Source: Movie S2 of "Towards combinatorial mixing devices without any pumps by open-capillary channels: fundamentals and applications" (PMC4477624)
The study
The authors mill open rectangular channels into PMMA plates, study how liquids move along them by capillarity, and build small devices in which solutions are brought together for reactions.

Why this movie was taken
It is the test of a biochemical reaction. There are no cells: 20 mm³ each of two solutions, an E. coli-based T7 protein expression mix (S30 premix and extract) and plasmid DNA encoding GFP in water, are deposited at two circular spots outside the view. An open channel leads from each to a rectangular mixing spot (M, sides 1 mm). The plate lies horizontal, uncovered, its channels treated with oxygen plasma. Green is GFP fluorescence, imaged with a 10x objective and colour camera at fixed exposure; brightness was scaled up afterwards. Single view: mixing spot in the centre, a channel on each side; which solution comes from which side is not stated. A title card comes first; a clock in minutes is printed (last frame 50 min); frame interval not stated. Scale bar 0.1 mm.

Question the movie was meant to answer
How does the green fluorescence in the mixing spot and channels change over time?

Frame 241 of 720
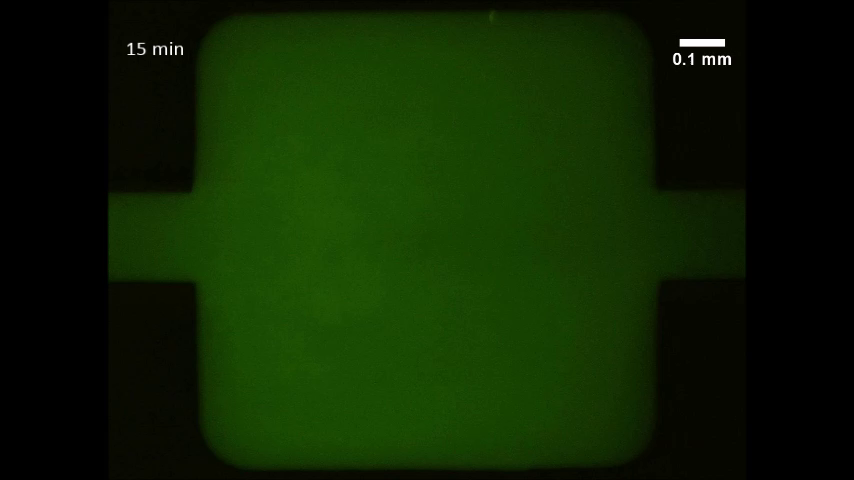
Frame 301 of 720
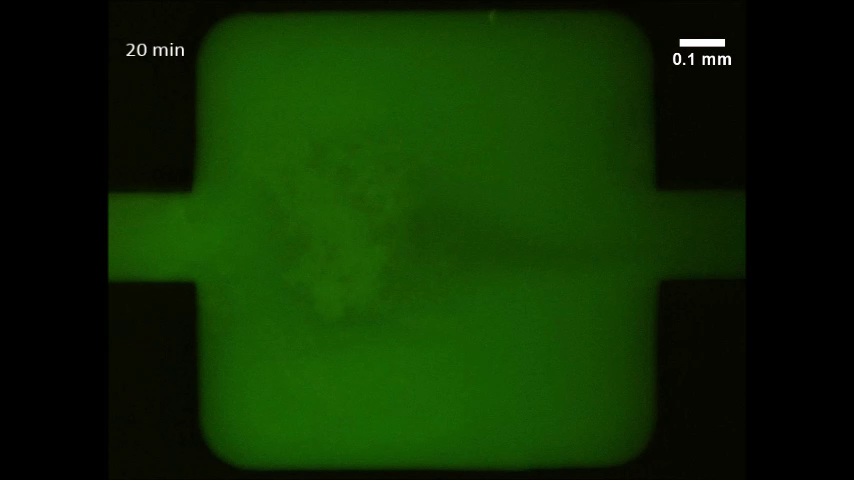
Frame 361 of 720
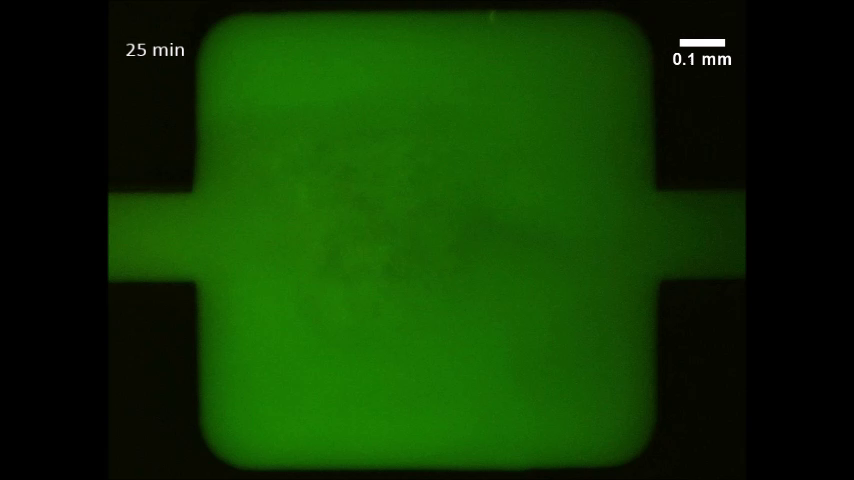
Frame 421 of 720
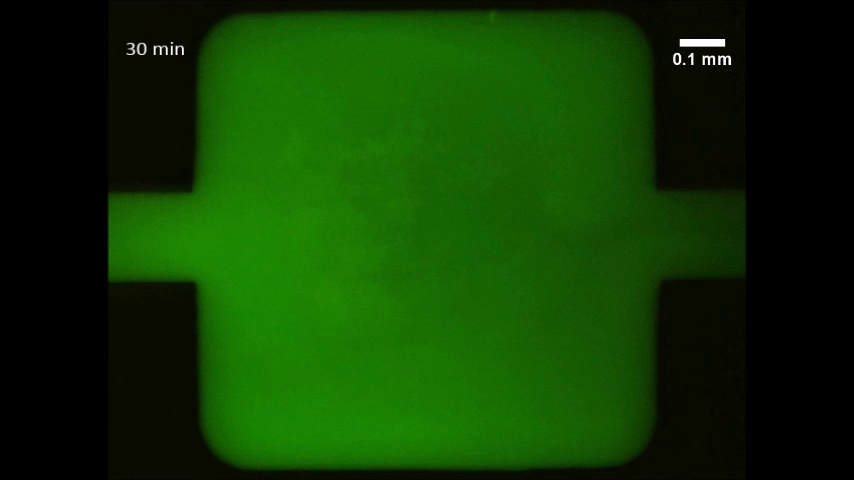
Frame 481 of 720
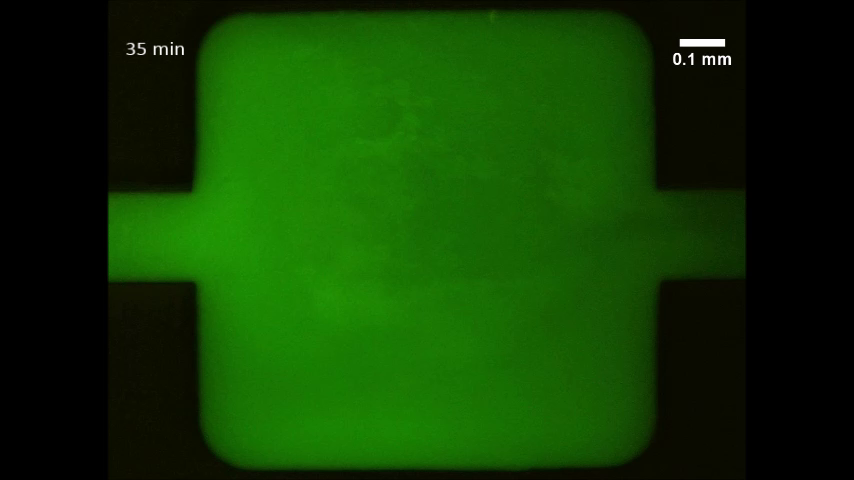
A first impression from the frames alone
One patch of material may stay pinned in the same place from about 15 to 45 min. Seen: the faint brighter patch at 15 min, the mottled patch at 20 min, the bright lower lobe at 35-40 min and the lobed patch at 45 min overlap closely by eye, with the lower lobe in almost the same spot each time. The notes treated some of these as separate or rearranged. Known: dissolved GFP would lose such edges within minutes, and liquid is evidently moving around the patch. Inference: a single raft or film, probably of extract protein at the air surface or stuck to the plasma-treated floor, persists throughout. Its contrast changes as the surrounding liquid brightens or dims and as focus shifts. A stationary condensate that holds GFP, ribosomes or nascent chains, and so acts as a local expression site, is a more speculative possibility.

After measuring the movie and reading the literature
A fixed patch persists in a drying reaction
In one uncovered, slowly drying cell-free GFP reaction, a mottled patch keeps the same texture in the same place (within about 10 micrometres) in all seven pictures from 15 to 45 minutes while a dark liquid streak beside it moves, so it is probably stuck or gelled material rather than flowing liquid; what it is made of was not tested.

What cannot be tested comes first: this is one patch in one experiment, with no depth, bleaching or composition data and no second movie of the same reaction. Position can be tested; cause cannot.

A cell-free reaction making GFP was left uncovered in a 1 mm well fed by two channels. The first reader thought one patch stays in the same place from about 15 to 45 min. For a core patch that is right. The movie is 11 stills held for 60 frames each, so seven stills, or 21 pairs, carry the claim. The walls stay within 2.3 pixels (about 5 um). The patch's fine texture matches best in place, rather than displaced, in 20 of 21 pairs in green and 21 of 21 in red. The same test passes in only 2-4 of 21 green pairs in the streak lane and three background regions. Small windows give median displacements of 5-10 um. Meanwhile the dark streak entering from the right retreats about 0.45 mm from 20 to 35 min. So the patch does not travel with the liquid.

Some results limit this. Coarser structure is looser, with best shift 3 pixels or less in 16 of 21 pairs. The bright lower lobe is the local maximum in 5 of 7 stills, not at 20 or 25 min, and is not brighter than its surroundings at 25 min. An upper arc and a right-hand patch become clear only from about 35 min and then stay, so this is a core with later additions. A few background pairs also correlate.

Free GFP, diffusing at about 67 um2/s in a similar reaction, would lose such edges in seconds (my estimate). The likeliest explanation is gelled or aggregated material, perhaps extract protein. Colour fits only partly. Floor or surface skin is unresolved: fine texture is gone at 50 min, when the spot has almost dried, while a faint left-hand residue matches little better than flipped controls. Onset is undated because the 10-min still is too insensitive. Local protein synthesis is untested.

The source figure prints these stills and attributes the inhomogeneity to liquid flow. Flow suits the streaks but not the fixed texture. The supplement's drawing pages could not be shown. Accumulation at evaporating surfaces and gelation in drying droplets are known; no report of it in an open cell-free reaction was found. The result is a modest correction to a caption and a caution that mean brightness can include stuck material.

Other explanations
1. Moving liquid, as the caption says (about 7% for the fixed texture). For: streaks move. Against: patch texture fixed in 20 of 21 pairs, streak lane in 3 of 21.
2. A fixed flow stagnation zone with exchanging particles (about 8%). For: patch lies near the streak tip at 20 min. Against: fine texture, not only outline, is kept after the streak retreats. Slow exchange cannot be excluded.
3. Floor texture from milling or plasma (about 4%). Against: lobed shape, later additions, no fine match at 50 min. The early stills are too insensitive to exclude it.
4. Codec carry-over or camera pattern (about 1%). Against: the same test passes in only 2-4 of 21 pairs elsewhere, and printed stills show the patch. Isolated background pairs do correlate.
5. Refocus as cause of the changing contrast, not of the fixed position: left/right wall widths 5.35-5.74 and 5.25-6.27 px give no sign of a large refocus, but the channel edge changes from 3.55 to 5.23 px between 15 and 20 min, so it is not excluded.
6. Local expression site with ribosomes or nascent chains (subtype of the best explanation, below 5%): untested.

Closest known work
Nearest opened: PMC9536018 (passages): in an evaporating water-glycerol droplet, particles accumulate near the liquid-air interface as a Marangoni ring. Same: material gathers at an open evaporating surface. Differs: model particles, ring-shaped, no gene expression.
PMC11632657 (opened, passages): drying blood droplets gel with arrested fronts. Same: a drying biological liquid becomes immobile. Differs: blood, front moves in from the rim.
PMC8023806 (opened, passages): ribosomes, RNA and nascent protein retained at DNA brushes in cell-free expression; source of 67 um2/s. Differs: DNA deliberately fixed to the surface.
PMC7534620 (opened, passages): protein aggregation in human neuronal and tissue lysates on RNA loss; no drying.
PMC2507708 (opened; no match for the words searched).
PMC4477624 (source, opened): same images, explained as flow.
Abstracts only: PMC10847435, PMC8160217, PMC10961727.
Left as new: one instance of a patch fixed for 30 min in an open cell-free GFP reaction, contrary to a caption. Ten searches of titles and abstracts found no report of it.

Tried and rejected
Continuous drift: not measurable, held stills. Image registration: not needed. Debris-mark focus measure: failed, it found a different pixel in each still. Patch versus 50-min residue: suggestive, but flipped controls are close. Early absence as onset: too insensitive. Colour as composition: mixed. Supplement figure pages: could not be shown. My first draft gave wall widths too narrowly, called the lobe position constant without its two exceptions, and lacked the equal test on background regions; all three are corrected here.

